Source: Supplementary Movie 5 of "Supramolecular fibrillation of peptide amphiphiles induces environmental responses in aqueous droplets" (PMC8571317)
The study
The authors work with a cell-free synthetic system. A short peptide precursor (PC8) carrying a reactive alkoxyamine group is enclosed in water microdroplets in oil (dodecane, with the surfactant Span 80). Octanal (T8), an eight-carbon aldehyde, can react with it to give a peptide amphiphile, PC8T8. They study this reaction and its product in a confined space.

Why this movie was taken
It is a cropped region of Supplementary Movie 2, which films the reaction in droplets on a microscope slide. Octanal was added to the emulsion at its top-right end and left to diffuse across the slide. Epifluorescence microscopy; the single green channel is Thioflavin T (ThT), a dye that becomes brighter when bound to peptide β-sheet assemblies. No other dye is described for this movie. Stated playback and frame rates imply about 30 s between frames, so 21 frames cover about 10 min; no clock is printed, and the time of the first frame relative to octanal addition is not stated. Scale bar 100 µm.

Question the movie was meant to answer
How do the ThT signal and the droplets themselves behave over time in the presence of octanal?

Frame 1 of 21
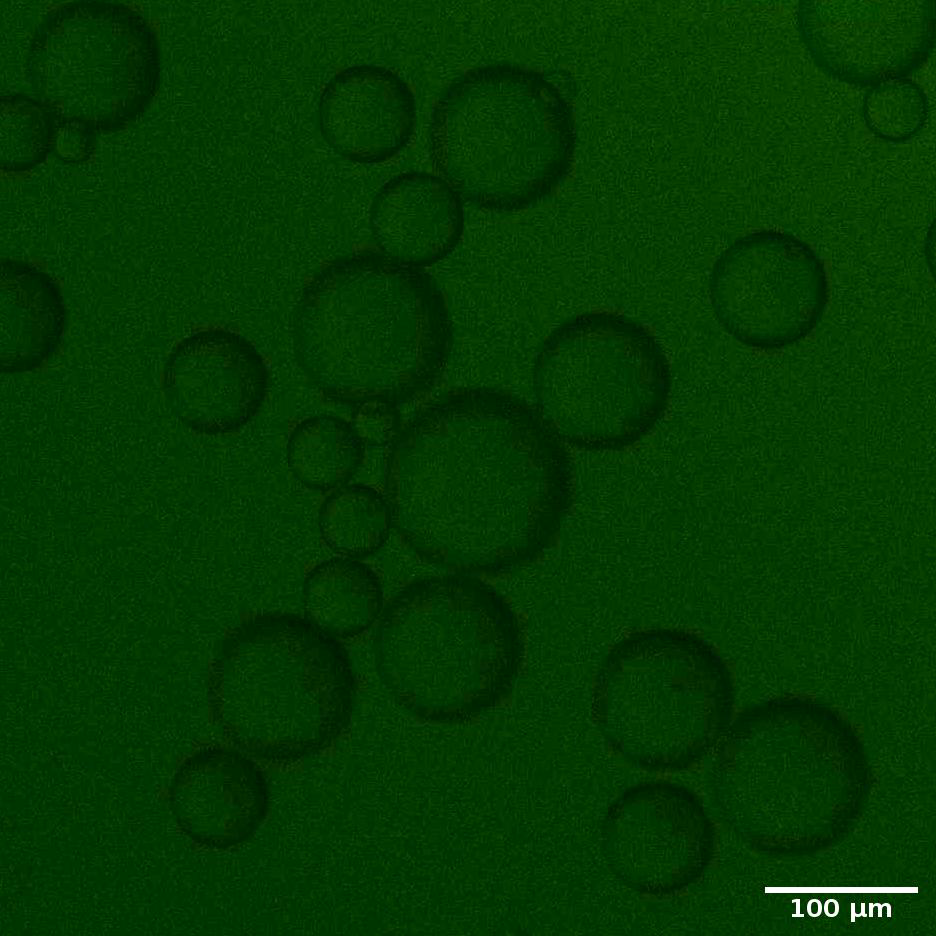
The system is an emulsion of synthetic compartments: water droplets in dodecane, each coated by Span 80 and holding the peptide PC8. The peptide's alkoxyamine should condense with octanal's aldehyde to form an oxime bond, giving PC8 a greasy eight-carbon tail. Octanal is oil-soluble, so it should travel through the dodecane and meet the peptide at or just inside each droplet's interface. Peptide amphiphiles of this kind commonly stack into β-sheet fibres, which ThT reports by brightening as its rotation is restricted. The experiment asks when and where assembly begins, and whether a product made at the boundary changes the droplets themselves.

For now the droplets show no detectable assembly. Their interiors are about as dim as the surrounding oil even after brightening, with no bright rim or fibres, so any product is below what ThT can reveal here. The dark rims are probably light bent at the curved water–oil interface, not a layer of material. The droplets, roughly 25 to 120 µm across, are round, and many touch without having merged, consistent with surfactant-stabilised interfaces. The background is slightly brighter toward the side where octanal was added, but the wider recording is brightest near its own centre and has no lit droplet yet, so this is most likely uneven illumination rather than octanal or product.

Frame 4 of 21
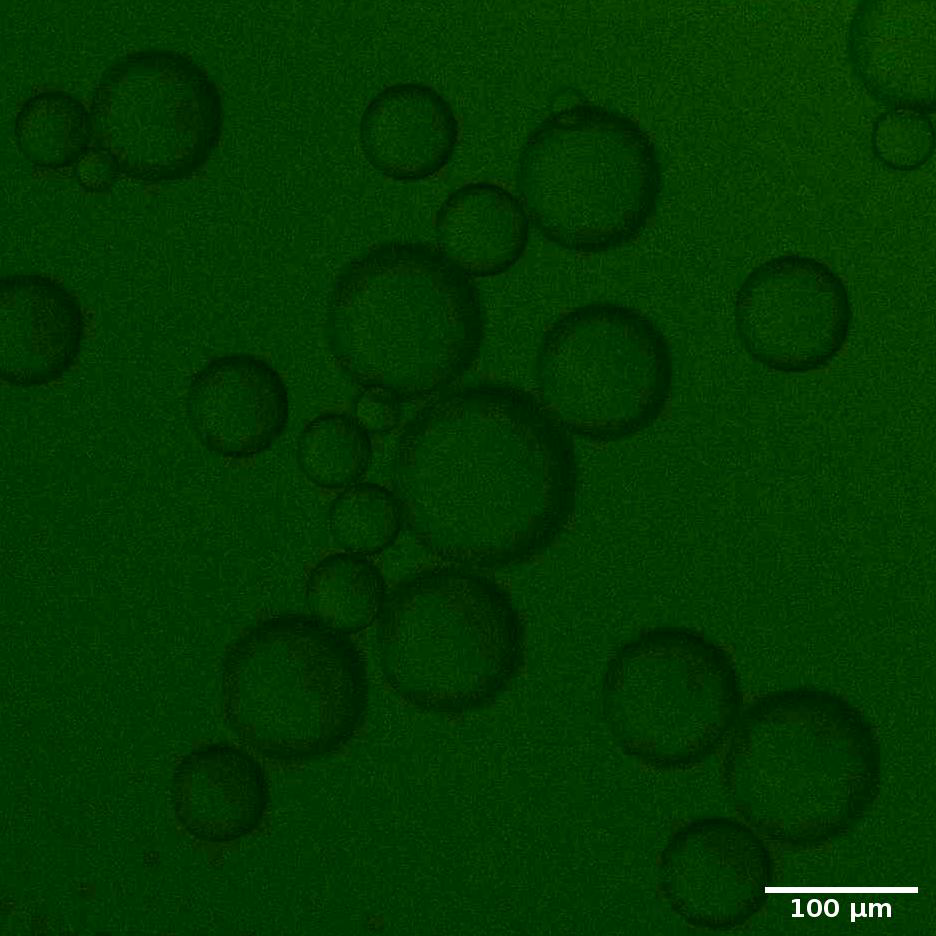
The droplets have begun to move before any assembly is detectable, and they move individually. Those in the upper part of the field travel toward the octanal side but also away from the top edge, by up to about 60 µm in 90 s, while the large central droplet shifts only a few micrometres. The big upper droplet speeds up after the first 30 s; a lower one slows as it slides from beside one neighbour to another. Such unequal speeds rule out simple stage drift.

The oil probably carries them, stirred by the octanal addition. Uneven octanal or Span 80, or product too scarce to register, could also vary interfacial tension and drive Marangoni flow, but these frames cannot separate the causes. Because the paths do not all point toward the source, chemotaxis is not established. ThT stays at background inside droplets and at their rims, while the droplets keep their size and do not merge, so their interfaces remain stable.

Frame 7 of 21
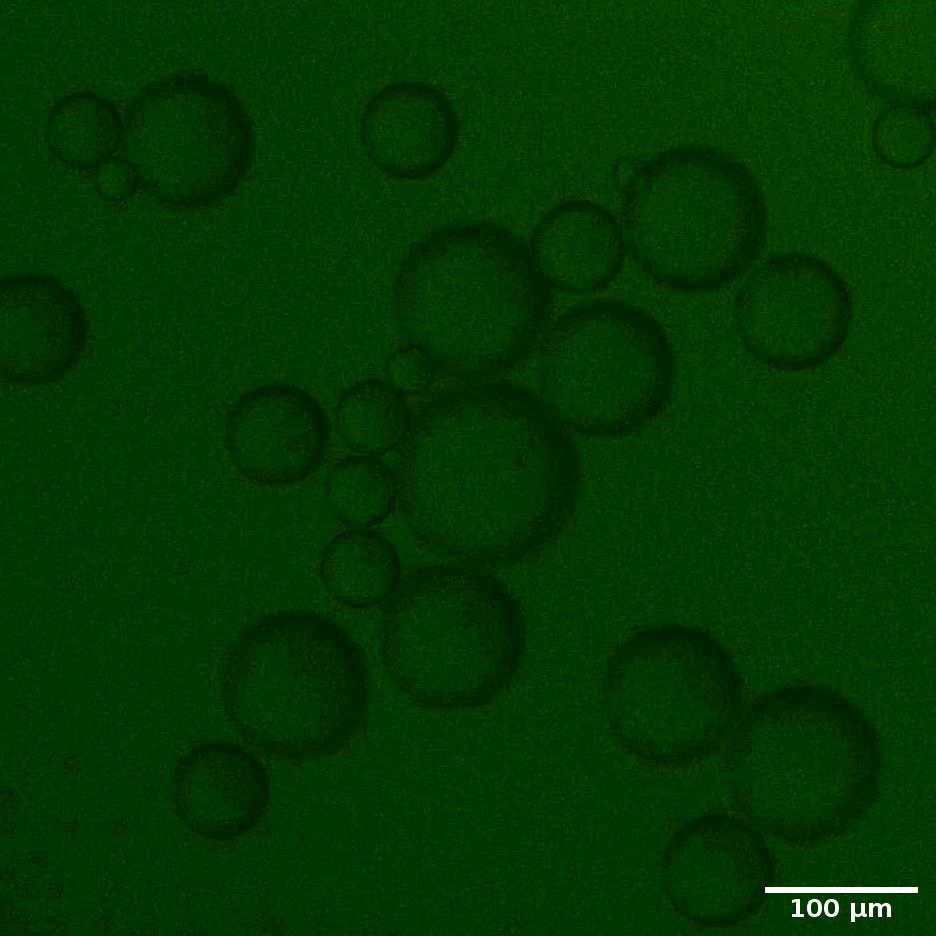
The droplets are still moving while any assembly stays below detection: ThT remains at background in interiors and at rims. The paths now converge on the cluster. The big upper droplet travels about 70 µm in 90 s, fastest in the first 30 s, and heads away from the top edge. Its large neighbour slides over the nearly fixed central droplet until it meets the one beside it, while small droplets climb the central droplet's other flank.

Neighbours keep contact as they travel. The upper three move as a chain, and a tiny satellite swings round the big droplet until it trails behind. Adhesion or flow around the leader could do this.

Several droplets close to the movers barely shift, which weakens my earlier preference for a simple oil stream unless those are pinned to the glass. Local interfacial flows become more plausible but remain unproven. Even pressed together, the droplets do not fuse, so the surfactant film holds.

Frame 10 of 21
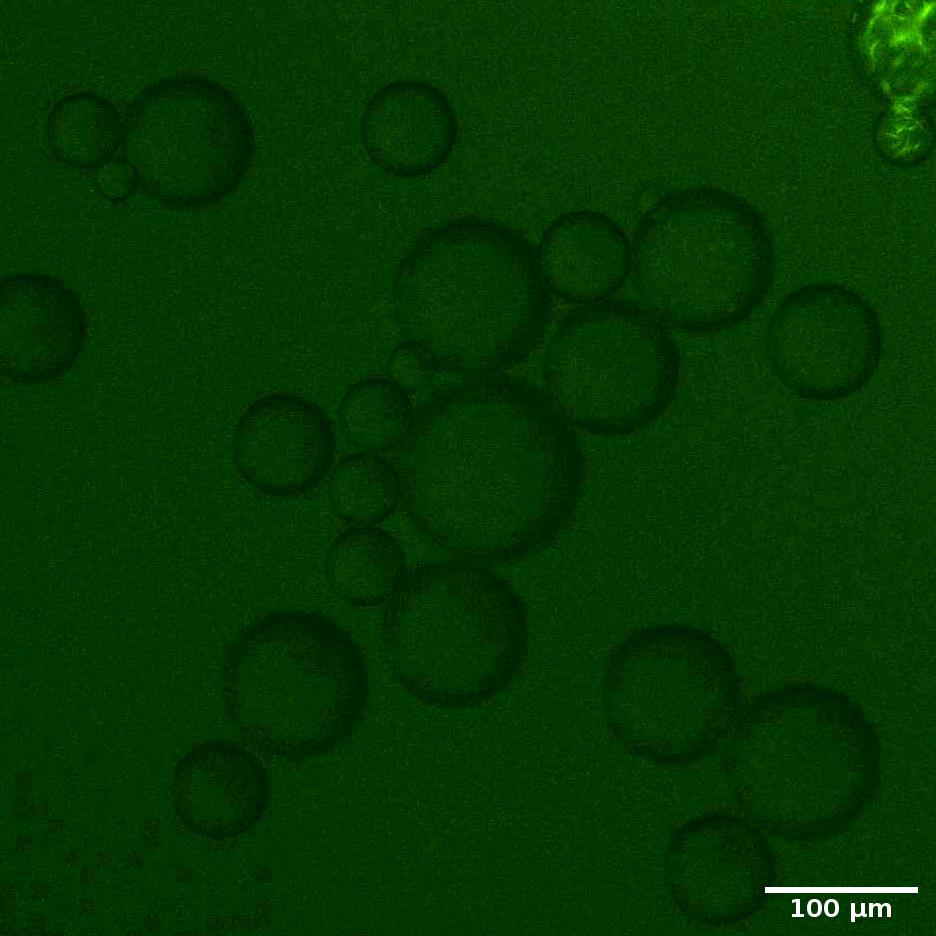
Peptide assembly becomes detectable, starting in the two droplets nearest the octanal source. Between the last two frames, within about 30 s, both go from background to a bright ThT network, implying that PC8T8 has formed and stacked into β-sheet fibres. Such a jump suggests nucleated assembly: product probably builds up unseen past a critical concentration, then fibres grow quickly. Octanal arriving along its gradient would explain why these lead, and in the wider recording droplets closer to the addition point lit up to about 2 min earlier. Widefield imaging cannot tell whether the strands fill the interior or line the surface; in the study's confocal sections of other reacted droplets, ThT is concentrated at the surface around a dim core.

Their contact now looks like a continuous bright neck, perhaps partial fusion halted by stiff fibres, though glare could hide an intact film. If fusion is real, my view that the interfaces hold no longer covers this pair.

The big upper droplet slows to a stop against its lower neighbour and shows faint interior speckles, possibly early assembly. The droplet beside it, motionless for about two minutes, moves off by nearly 30 µm once the big one reaches it. It was probably pushed at first, but it keeps going after a gap opens, so flow or interfacial forces may add. Movement here therefore began well before detectable fibres.

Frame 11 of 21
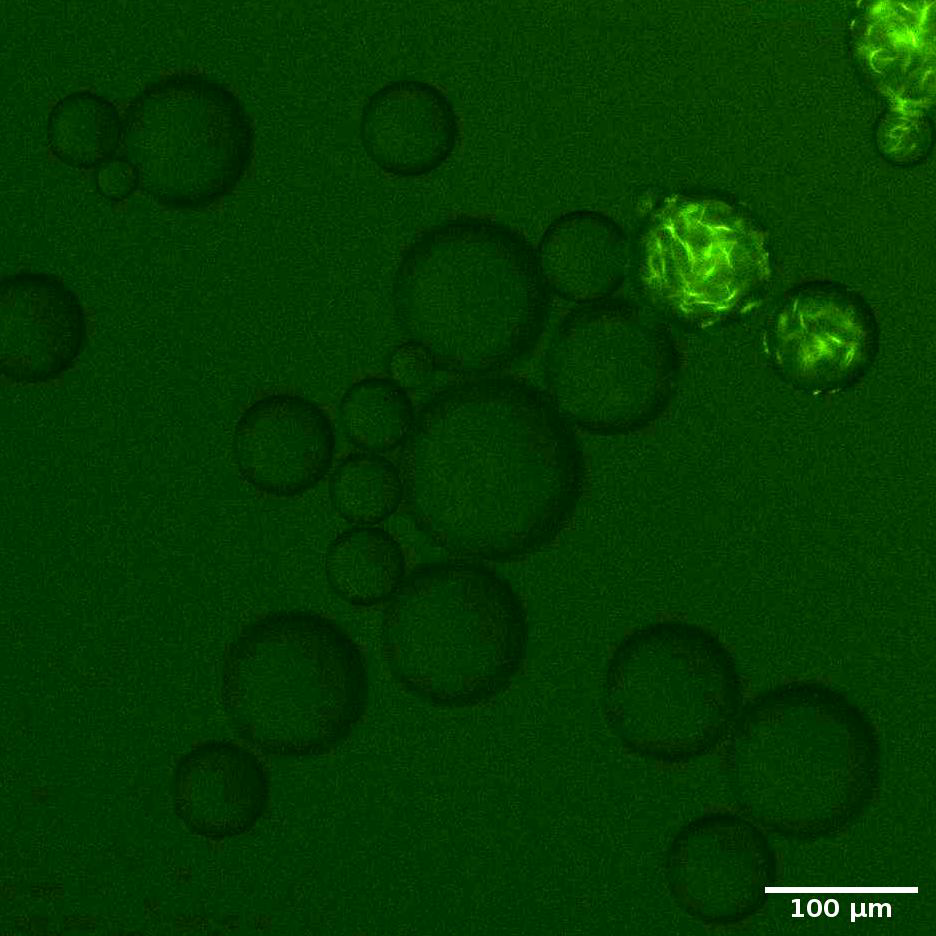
Assembly spreads to the next two droplets from the octanal source: the big upper droplet and its right-hand neighbour go from near background to a dense ThT network within about 30 s. The big droplet's earlier speckles were therefore probably the first fibres. This second sudden onset strengthens the nucleation idea: each droplet seems to wait until its own PC8T8 passes a threshold, then fills quickly with strands or bundles reaching about 20 µm.

The two droplets touching the big one's other side stay dark, so contact does not pass assembly on within this interval. Onset follows distance from the source, as expected if octanal spreads through the oil. Bright patches along the smaller droplet's edge hint at fibres at the interface, though refraction could displace them.

Both droplets are essentially stationary and still round as the fibres appear, so rapid assembly produces no visible propulsion yet. The first pair brightens further, and its neck persists without rounding up, compatible with arrested fusion or an intact film.

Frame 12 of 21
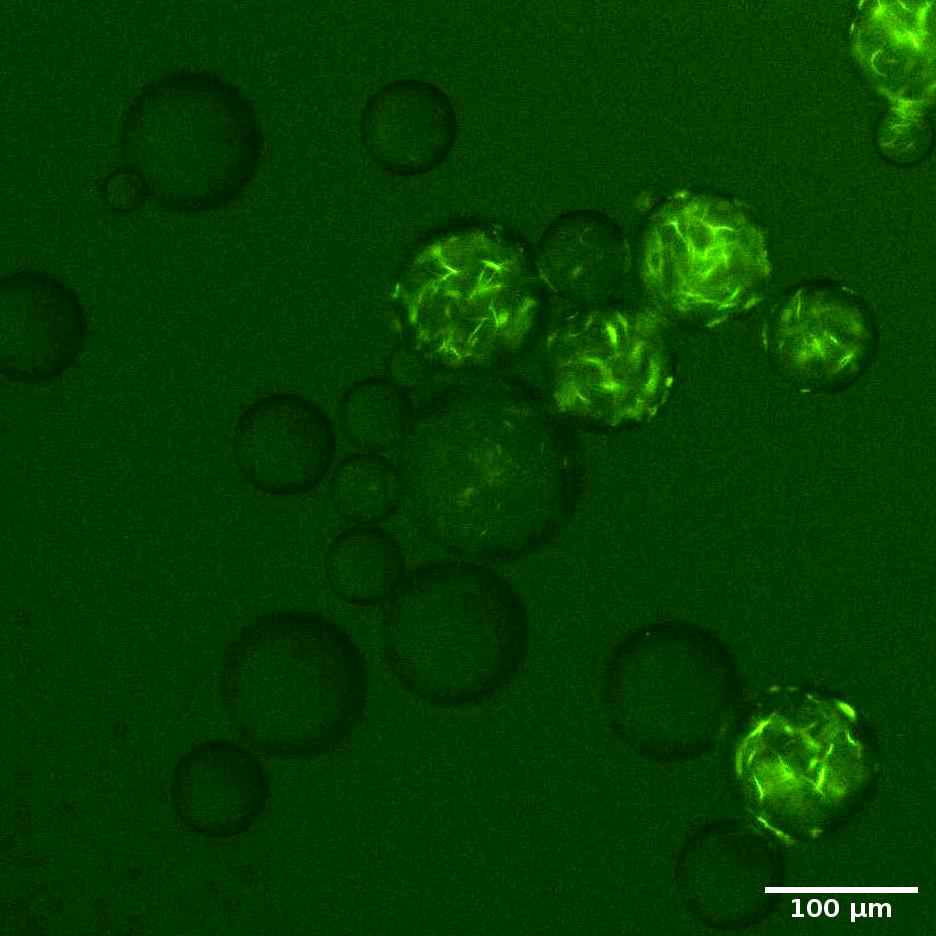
Assembly now sweeps through the cluster, and elsewhere two droplets appear to fuse. Three more droplets, the two dark neighbours of the big upper one and a distant one near the scale bar, go from background to dense ThT networks within about 30 s. The small droplet wedged between lit neighbours and the large central droplet show only faint speckles, probably first fibres.

The order still fits a front advancing from the octanal side. The droplet near the scale bar probably lights along with cluster members because the front crosses obliquely: in the wider recording, droplets beyond it on that side had lit about a minute earlier. The wedged droplet lags larger neighbours on both sides, so chance nucleation, likelier in larger volumes, or uneven octanal delivery could add scatter. Strands along the edge of the droplet near the scale bar add to the hint of fibres at the interface.

In the ThT-dark group farthest to the upper left, a droplet about 50 µm wide vanishes while its neighbour grows from about 85 to 92 µm, matching their combined volume. Coalescence is therefore likely, so the surfactant film does not always hold. The merged droplet is already round, unlike the necked pair, as expected without a stiff fibre network.

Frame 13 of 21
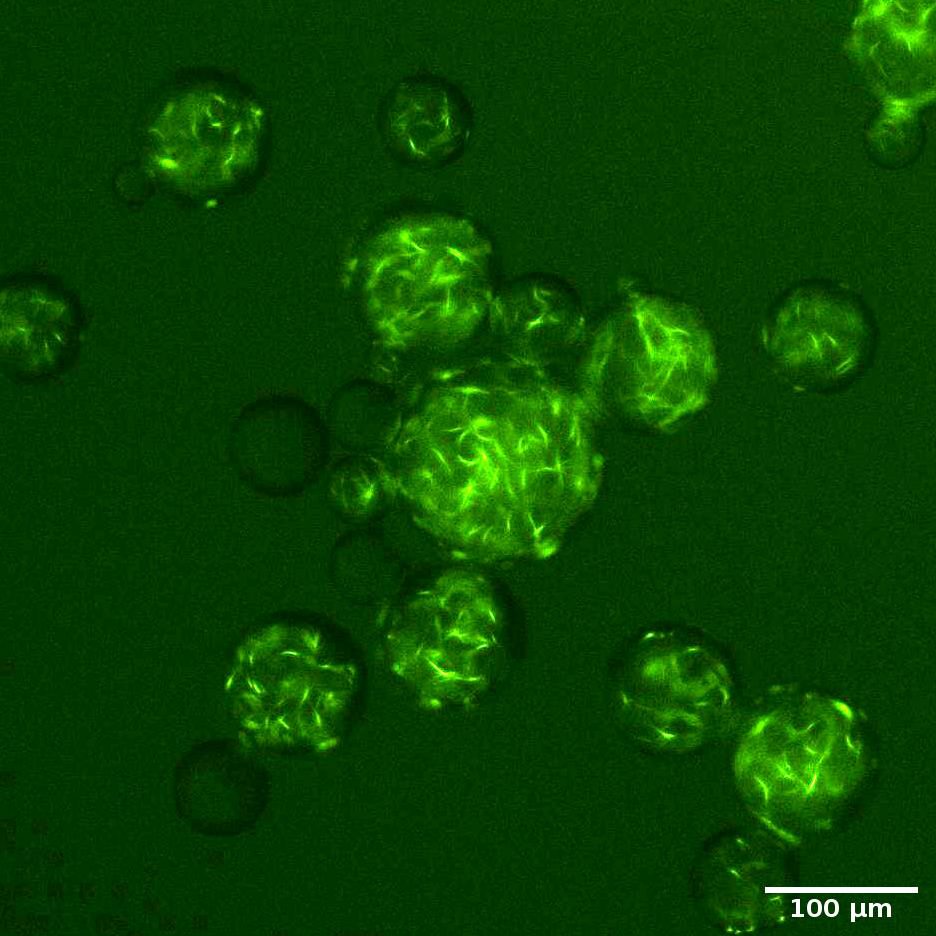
Assembly becomes nearly field-wide. About ten more droplets gain clear ThT-bright fibres within 30 s, including the recently merged one. The five or so that stay dark all lie on the side away from the octanal, so much of the order fits the advancing front, which crosses the wider recording at roughly 150–180 µm per 30 s. Size may add a delay: the dark ones are all about 65 µm or less, whereas every larger droplet has lit, even some farther away. But three small ones of about 47–63 µm have lit too, and a 44 µm droplet was among the first pair. Chance nucleation, likelier in larger volumes, would fit a modest lag, as would dimmer widefield signal from thin droplets. Elsewhere amyloid lag times have been reported to change with droplet volume in either direction (PMC9143811).

The large central droplet has probably fused with its fibre-filled upper-right neighbour. One droplet is lost from the cluster, and the central one widens from about 120 to 135 µm, near the combined volume. Incoming fibres could have seeded its sudden network, though its own speckles came first. The result is nearly round, so fibres need not arrest fusion, as I suggested for the necked pair.

The fibre-filled big upper droplet, still carrying its tiny satellite, apparently moves about 70 µm into the vacated place, and two neighbours shift 30–50 µm. Fusion probably pulled them along, though interfacial flow could contribute.

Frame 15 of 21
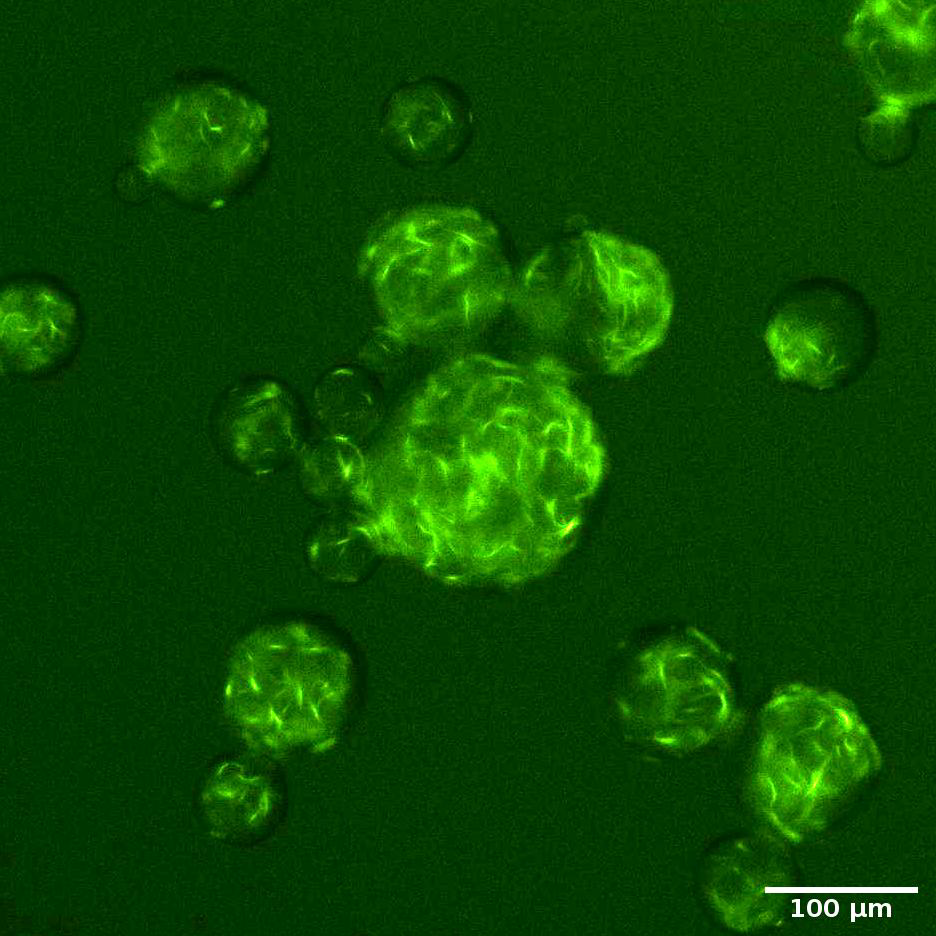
Assembly has now reached nearly every droplet, and fibre-filled ones go on fusing and rearranging their contents. The remaining small droplets gain ThT-bright strands, most within 30 s, leaving only the tiniest satellites without clear fibres. Any size-related delay is therefore short.

Two fusions occur between the last two frames. The lower neighbour disappears and the central droplet widens from about 135 to 150 µm, close to the combined volume. The small wedged droplet joins the big upper one, which becomes about 103 µm wide, again as their volumes predict, and gains a lobe on that side with few strands. All four already held fibres, strengthening the case that fibres do not prevent coalescence. The central droplet's outline stays uneven, drawn toward the small droplets, which shift about 20 µm away, probably displaced by the fusion.

Fibres also gather within droplets. In the isolated right-hand droplet, scattered strands collect over a minute into a cap facing away from the octanal source, while the droplet stays put. In the necked pair, the small partner's strands fade from its body as the neck stays bright, suggesting withdrawal to the contact. Internal flow or network contraction could do this. The newly enlarged big upper droplet has its densest fibres on another side, partly because its fibre-poor partner joined opposite, so the octanal gradient alone does not explain polarity. The droplet near the scale bar holds an angular fibre mass; whether its interface is deformed too is unclear.

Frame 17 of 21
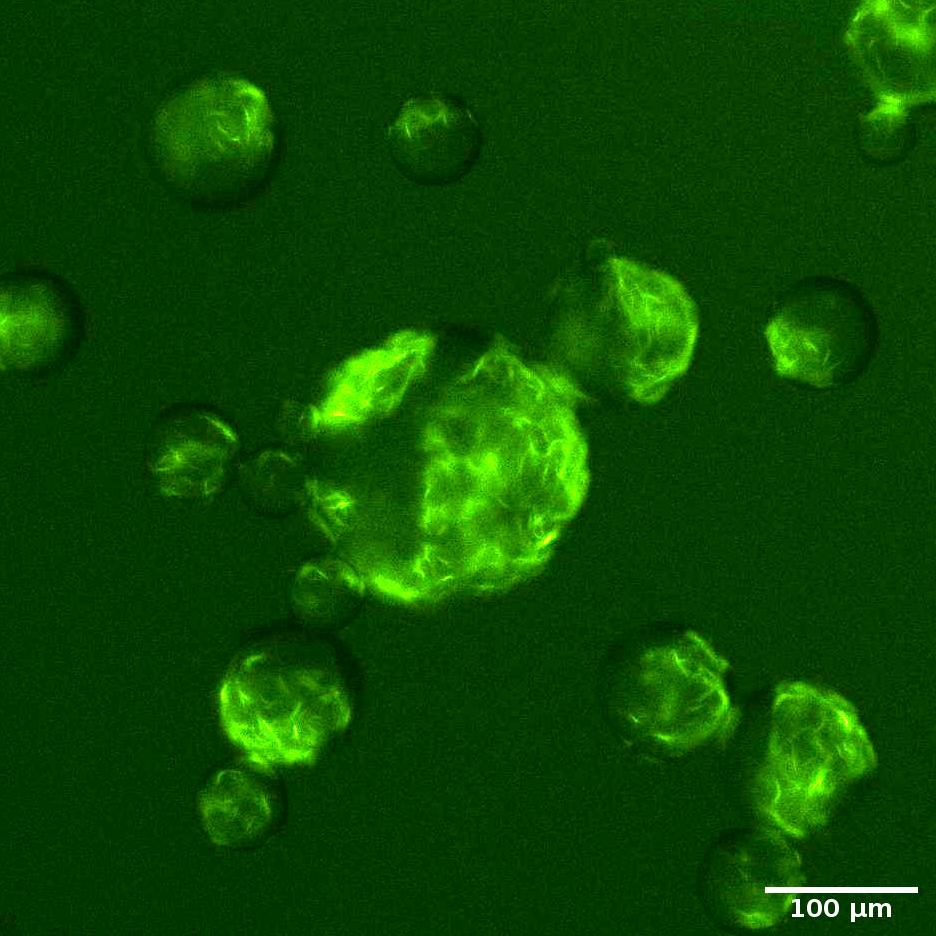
The fibre networks now behave like soft gels, compacting into caps and staying intact when their droplets fuse. In the other large upper droplet, the one that earlier slid over the central droplet, the ThT-bright strands first gather on the side away from the central droplet. Within the next 30 s the two apparently fuse into one about 180 µm across, slightly wider than their volumes predict (about 167 µm), so perhaps flattened. The incoming network persists there as a dense wedge, separated from the main one by a fibre-poor region. Water has apparently merged, but the assemblies have not mixed. A small neighbour fused earlier, leaving its own bright clump, and a satellite about 31 µm wide vanished beside the upper-left droplet, probably absorbed by it. The larger fusion probably displaces the small droplets, by up to about 70 µm.

Four other droplets also polarise, toward differing sides, so a shared octanal direction is unlikely. Denser caps beside cleared regions suggest contraction, perhaps by bundling, though interfacial flow could sweep fibres together.

The droplet near the scale bar now shows a rounded fibre-free side beside its angular fibre mass, so the angles at least partly trace the network, not a uniformly stiffened interface.

